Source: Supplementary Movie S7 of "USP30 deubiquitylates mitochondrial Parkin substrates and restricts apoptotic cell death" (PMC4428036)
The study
The authors use siRNA to deplete USP30, a deubiquitylase located on mitochondria, in cultured human cells and examine responses to mitochondrial depolarization and to BH3-mimetics, drugs that bind anti-apoptotic BCL2-family proteins.

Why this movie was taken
It tests the BH3-mimetic ABT-737 (10 µM) in U2-OS cells, a human cancer line not described as carrying the YFP-Parkin used elsewhere in the study. Cells were transfected with siRNA for 72 h, then given the drug and filmed live with a 20x objective. Three labelled panels: NT1 (non-targeting siRNA, top left), U30D1 (top right) and U30D3 (bottom left), two independent USP30 siRNAs; the bottom right is empty. Grey is the transmitted-light image. Pink is DRAQ7, a dye that cannot cross an intact cell membrane. Blue is taken to be Alexa Fluor 350-annexin V, an apoptosis marker (the paper's still figure shows it in green). The printed clock runs from 00:00 to 12:00 (read as h:min), 49 frames, about 15 min apart. No scale bar is visible in the frames supplied.

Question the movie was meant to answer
How do cells in each siRNA condition respond to ABT-737 over time, and does the response differ between panels?

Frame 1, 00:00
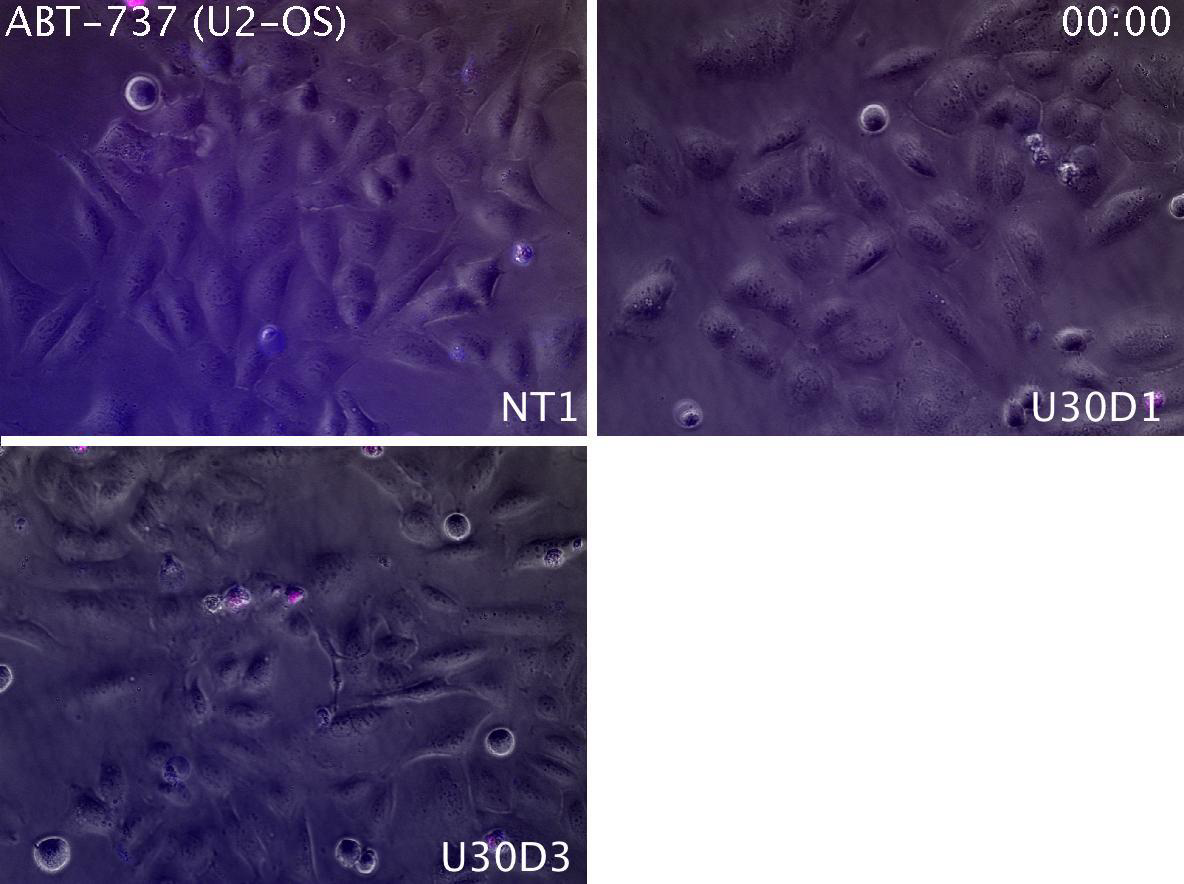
These U2-OS cells live or die by a balance held on the mitochondrial outer membrane. Anti-apoptotic BCL-2, BCL-XL and BCL-w restrain BH3-only activators and BAX/BAK; if BAX/BAK open pores, cytochrome c escapes and caspases dismantle the cell. From other work, ABT-737 fills the BH3-binding groove of those three proteins but binds MCL-1 poorly, so MCL-1 can keep drug-treated cells alive. USP30 strips ubiquitin from proteins on the same membrane, and the experiment asks whether losing it lowers the threshold for death. Two independent siRNAs guard against off-target effects. Annexin V should report phosphatidylserine exposed on dying cells, and DRAQ7 the later loss of plasma-membrane integrity.

At the start, most cells in all three conditions are spread, attached and DRAQ7-negative, so 72 h of knockdown has not by itself killed the population. A few shrunken, granular bodies already carry annexin V or DRAQ7, including a small cluster in U30D3; these died before filming and set the baseline. Smooth, round, unlabelled cells could be in mitosis or loosening before death, which one frame cannot settle. The diffuse annexin-channel haze, strongest in NT1, does not follow cells and is probably background, so only signal concentrated on cells should count.

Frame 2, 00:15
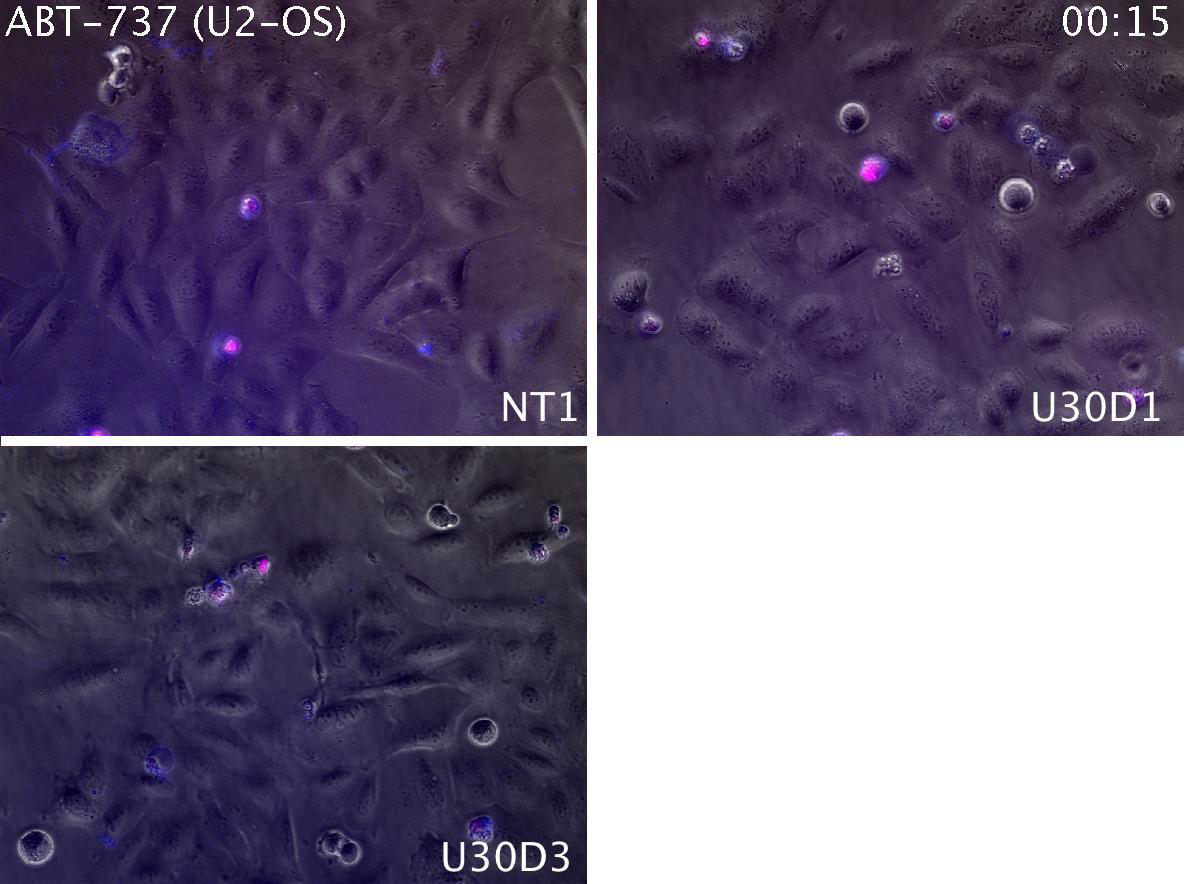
Most cells in all three conditions stay spread and DRAQ7-negative, so ABT-737 has not yet tipped the population; a few individual cells change shape, controls included. In NT1, a large granular cell that was still spread contracts and now gathers annexin V without DRAQ7, consistent with phosphatidylserine exposure while its membrane still holds. Nearby, a smooth round cell has become a lobed, refractile cluster, and a round cell in U30D3 has pushed out a bleb. Caspase-driven contraction of the actin cortex could do this, but cells leaving mitosis abnormally can also bleb (PMC4444126) and neither cell carries clear annexin V, so these two are not yet evidence of death. Other round cells in U30D3 are unchanged.

Several compact DRAQ7-positive bodies appear, most in U30D1. Fifteen minutes is short for a spread cell to reach this end stage, so many are probably earlier corpses that drifted in or had not yet taken up dye. They are weak evidence for an siRNA difference. NT1's annexin haze fades while its cells persist, supporting the background reading.

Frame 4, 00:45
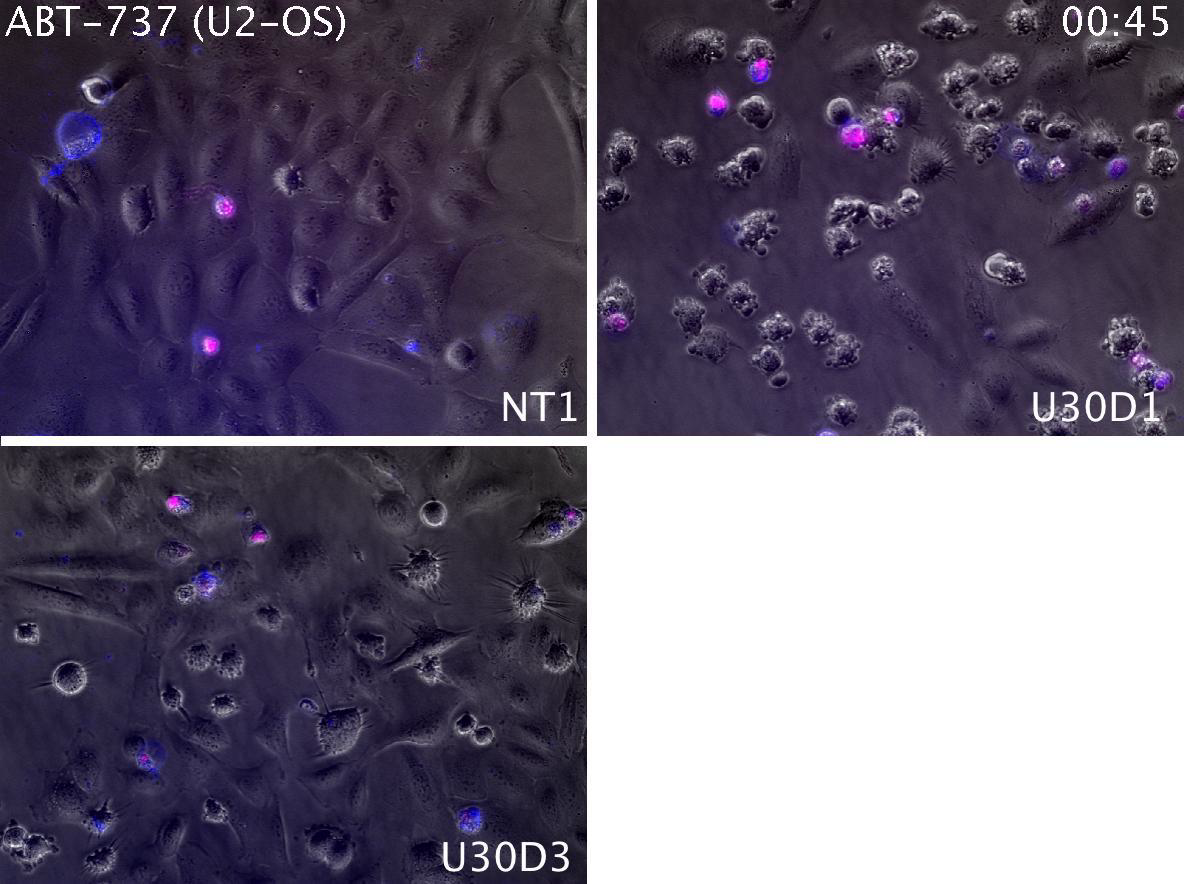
Cells in both USP30-depleted populations are now entering the contraction phase of apoptosis in a wave, far ahead of the control. In U30D1, scattered cells round up by 00:30, and by 00:45 most have shrunk into clusters of blebs, leaving bare substrate and a few spread survivors. U30D3 starts more slowly, but many of its cells have now contracted, some still tethered by spiky retraction fibres; in NT1 only a handful are rounding. Agreement between two siRNAs favours USP30 loss lowering the death threshold, though U30D1's greater speed could reflect stronger depletion or an off-target contribution.

Such near-synchrony suggests that BAX/BAK pores open in many cells at once; from other work, caspase-cleaved ROCK1 then drives actomyosin blebbing. Most newly blebbed cells lack DRAQ7, so their membranes still hold, and annexin V is faint, perhaps because it lags or Alexa 350 is dim. NT1's large granular cell runs differently: it is strongly annexin V-positive and lifts a smooth dome of membrane while still excluding DRAQ7.

A bleb alone does not mean death. The one noted in U30D3 has retracted, and NT1's lobed cluster has drawn back into a smoother round body. Another smooth round U30D3 cell splits into two by 00:45, so it was in mitosis and can still divide in the drug.

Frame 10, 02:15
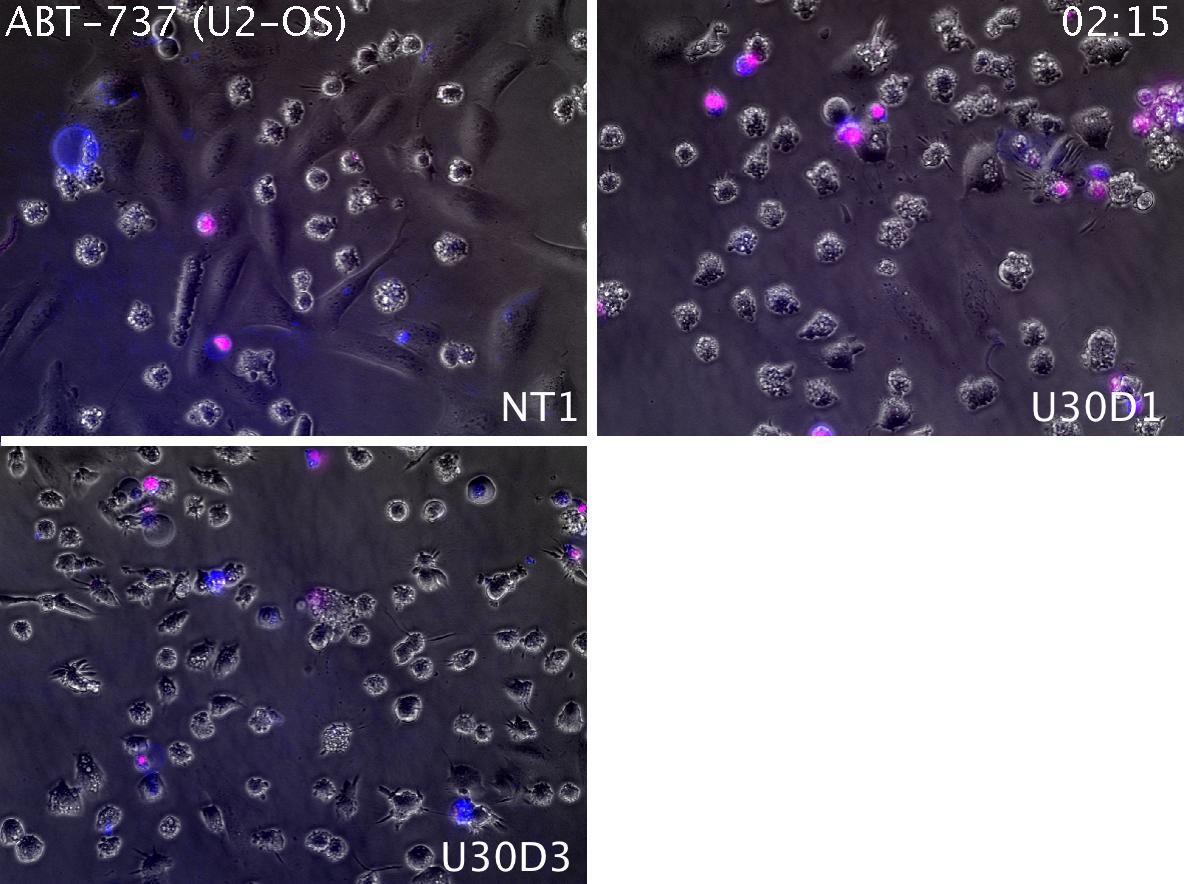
Apoptotic contraction has now run nearly to completion in both USP30-depleted populations, while the control is only part-way through. U30D3 catches up fast: most of its remaining spread cells round and retract by about 01:15 to 01:30, so its gap from U30D1 was mainly a delay in onset. In NT1, cells begin contracting in numbers from about 01:00 and keep joining one by one, yet many spread cells still lie between the blebbed ones. ABT-737 therefore kills control cells too, and USP30 loss appears to make death earlier and more synchronous. The staggered control deaths probably reflect cell-to-cell differences in MCL-1 or other BCL-2 proteins. A few flat cells persist in U30D1, perhaps poorly depleted or well buffered.

Two fates separate division from death. U30D3's two daughters reattach by 01:30 but contract together by 02:15, perhaps because sisters inherit similar BCL-2 protein levels. NT1's formerly lobed cell flattens back onto the substrate, so its early blebbing was not terminal.

Most contracted cells still exclude DRAQ7 an hour or more later, and some show faint annexin V, which fits apoptosis rather than immediate lysis. Swelling has already begun in a few: NT1's annexin V-coated cell carries a clear balloon, and a U30D3 cell spread at 01:00 blebs by 01:30 and is ballooned by 01:45, both without DRAQ7. A DRAQ7-positive clump gathers at U30D1's edge, but drift could explain it.

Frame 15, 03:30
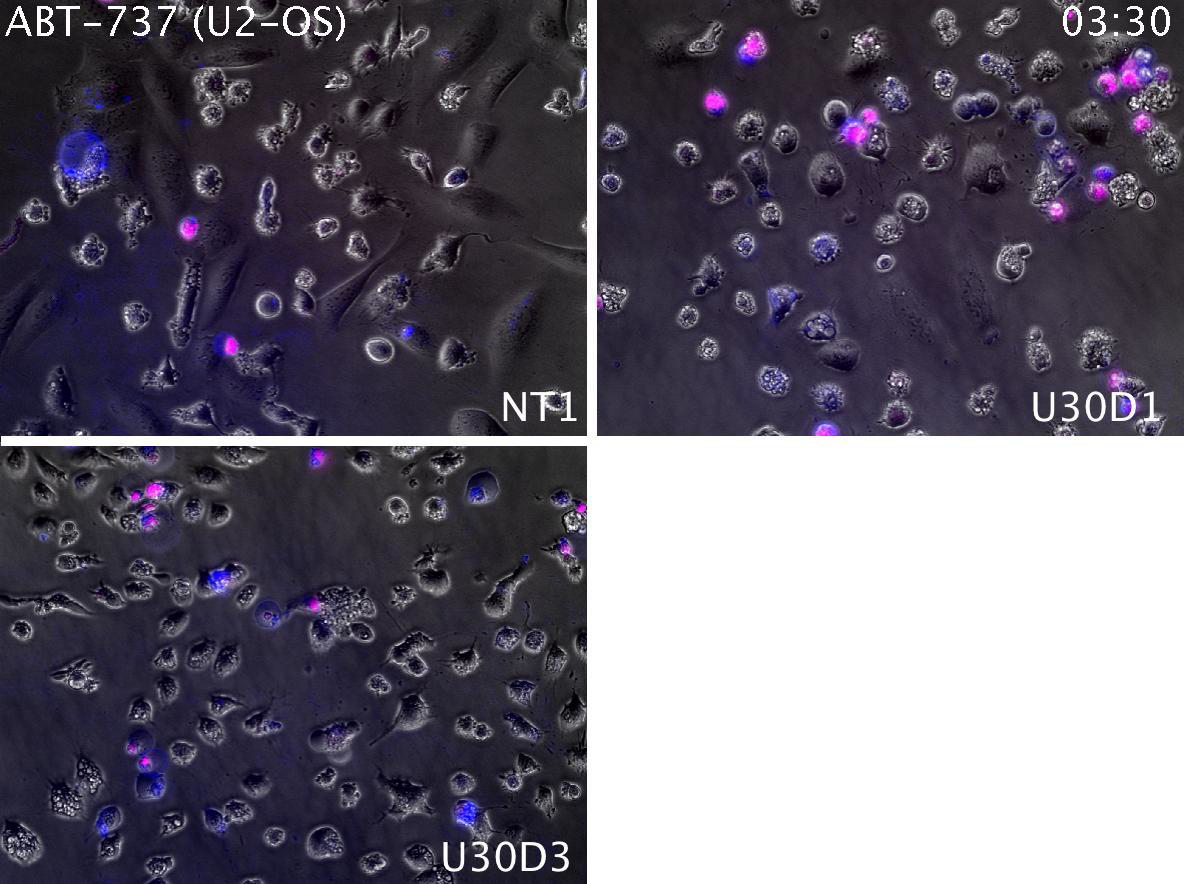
The USP30-depleted cells are moving from contraction into the membrane-signalling stage of apoptosis. In U30D1, annexin V builds gradually on many individual blebbed cells while close neighbours stay dim, so this is cell-bound signal and not background. It becomes clear about two hours after those cells contracted, supporting the earlier guess that annexin V lags. From other work, caspases activate the scramblase Xkr8 and inactivate flippases, exposing phosphatidylserine. U30D3 shows this more weakly; many of its cells look smoother and less refractile, some broader or elongated, suggesting that blebbing is subsiding. Falling ATP or cortical relaxation could explain that, though partial respreading is possible.

DRAQ7 shows no matching wave, so most contracted cells still hold their membranes. A rare exception is a U30D3 cell beside an early corpse, which is ballooned by about 02:45 and admits DRAQ7 from about 03:00, so swelling came first.

In NT1, more spread cells retract one at a time and others remain flat, so the control keeps dying asynchronously. Two neighbouring cells pass through a smooth, rounded stage between 02:45 and 03:30, so a smooth sphere is not by itself a sign of mitosis or of survival. Two flat U30D1 cells in the central bare area are unchanged, marking genuine resistance so far.

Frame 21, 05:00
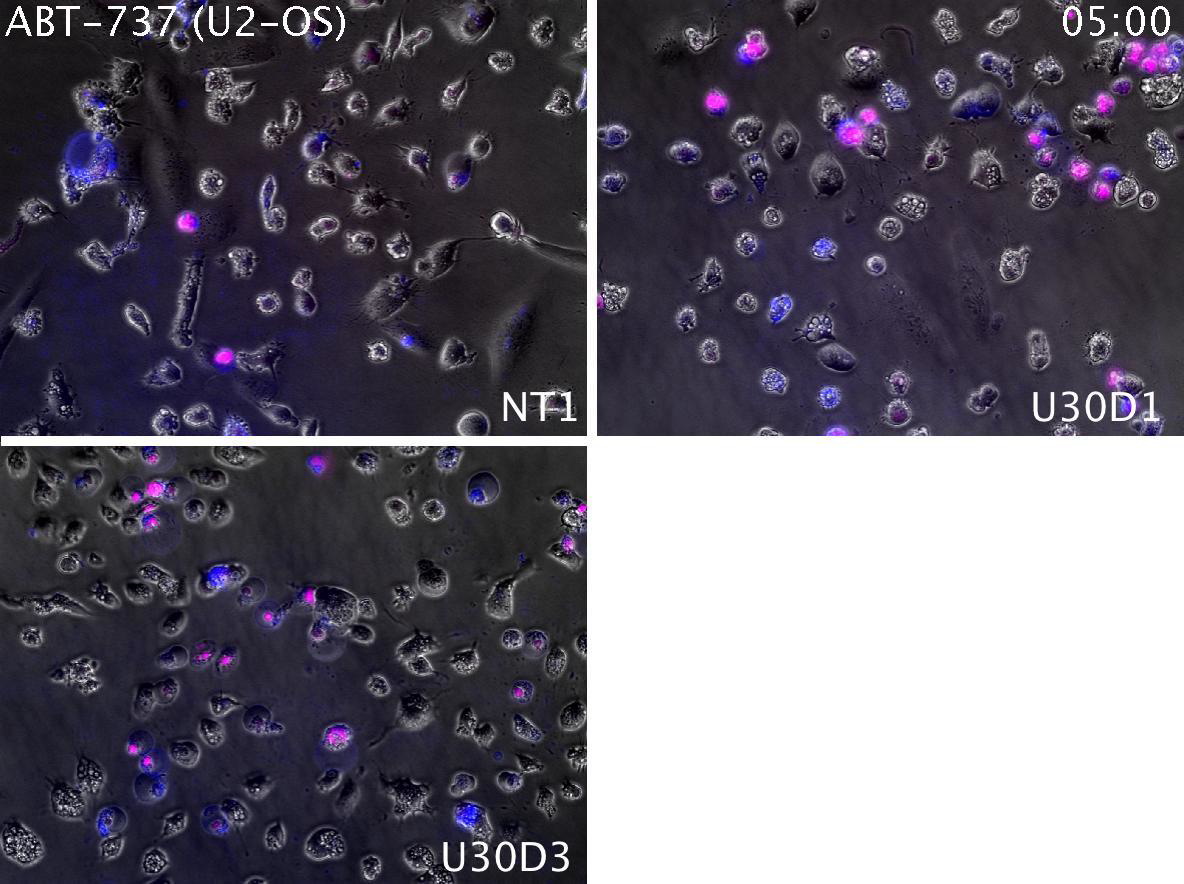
More U30D3 cells are now passing from apoptosis into secondary necrosis, as their plasma membranes fail. A contracted cell in the lower centre admits DRAQ7 from about 03:45, an adjacent pair follows near 04:30 and another by about 04:45. All take up dye in place, so these are real transitions and not drifting corpses. The dye marks patchy bodies, probably condensed, fragmented chromatin. Thin, clear balloons swell from several more cells, suggesting that ion pumping has failed and water is lifting membrane from a weakened cortex. This makes the smoothing noted earlier look more like pre-lytic relaxation than respreading.

U30D1 cells contracted first, yet most isolated ones keep their blebs and still exclude DRAQ7, some with persistent annexin V. Early contraction therefore does not predict early lysis. Its DRAQ7-positive edge cluster mostly rearranges.

In NT1, more spread cells contract, but few flat ones remain, so the control has largely caught up by 05:00 without a new DRAQ7 wave. Among the late ones is the cell that had blebbed and respread: it lay flat at 04:15 and contracts near 04:45 with a neighbour, so recovery from early blebbing gave it hours, not escape. The two flat U30D1 cells persist.

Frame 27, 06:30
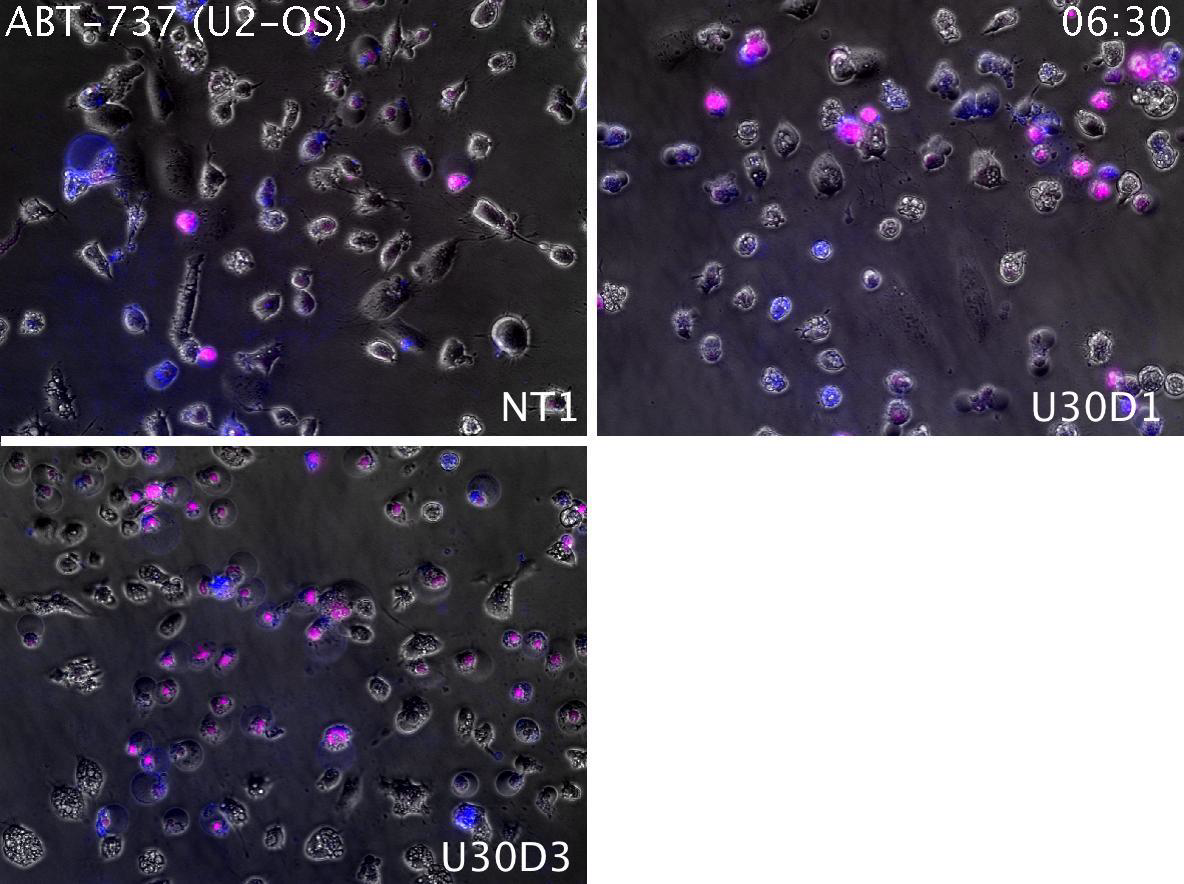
Secondary necrosis is now spreading through U30D3. Many contracted cells admit DRAQ7 one after another where they sit, and the dye picks out small, compact patches inside swollen, clear membrane balloons. This supports the earlier reading that cells with condensed chromatin take on water and then lose their barrier. With no phagocytes evident to clear them, apoptotic cells probably end this way as ATP runs out, though caspase-driven membrane rupture could contribute.

U30D1 follows much less. A small round cell beside the bare area gains annexin V rather than clear DRAQ7, and most contracted cells still exclude the dye, although a few near the lower edge now show weak signal. Since the two siRNAs disagree here, lysis timing is weaker evidence for a USP30 effect than early contraction was.

Leakage has also begun in NT1: about a dozen contracted cells now show at least faint DRAQ7. In an annexin V-positive, ballooned one the dye appears from about 05:15 and builds, giving the expected order within one cell. A flat cell draws in from about 05:15 and is a large smooth sphere by 06:00; mitotic rounding is possible, but other control cells rounded smoothly on the way to contraction. Other flat cells survive there, as do U30D1's two.

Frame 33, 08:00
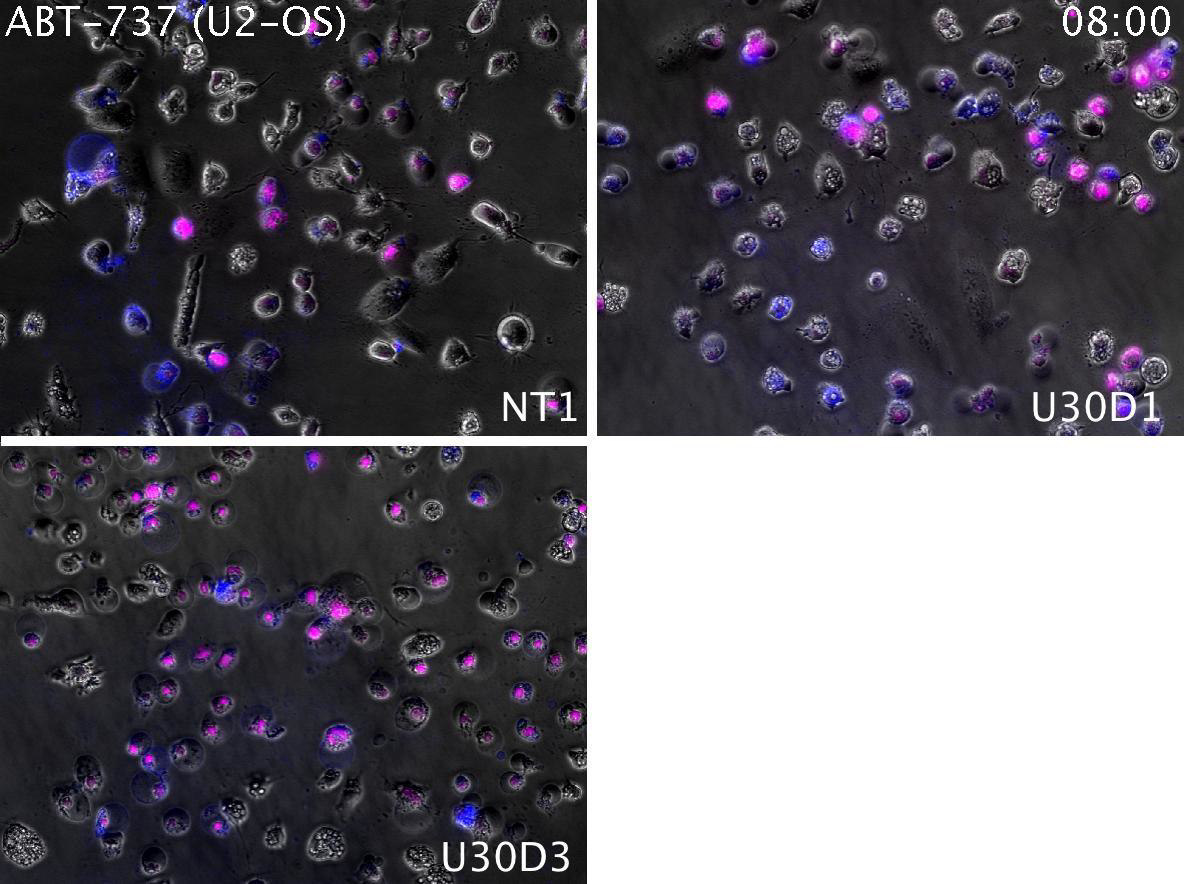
Membrane failure is now advancing in the control and parts of U30D1, while U30D3's wave continues at a somewhat lower pace. In NT1, an annexin V-marked cell admits DRAQ7 from about 06:45 and its touching neighbour by 07:15; another cell to their right follows and brightens to 08:00. The signal builds over several frames, suggesting that dye enters gradually through a leaky membrane to reach the DNA. Nearby, a flat control cell collapses into a blebbed ball within 15 minutes, so NT1 is still recruiting new deaths as others lyse.

In U30D3, several large granular cells join the DRAQ7-positive group, but others still exclude the dye. U30D1 gains DRAQ7 near its lower right edge and in a contracted cell near the top that brightens and swells around 07:45 to 08:00. Most isolated cells hold, including the small round one beside the bare area, which carries annexin V without DRAQ7: phosphatidylserine exposure and leakage are separate steps.

NT1's smooth sphere stays round after two hours, held by retraction fibres and without dividing, which could be mitotic delay. It excludes DRAQ7, and its only annexin V is a few specks that it already carried while flat. U30D1's two flat cells survive.

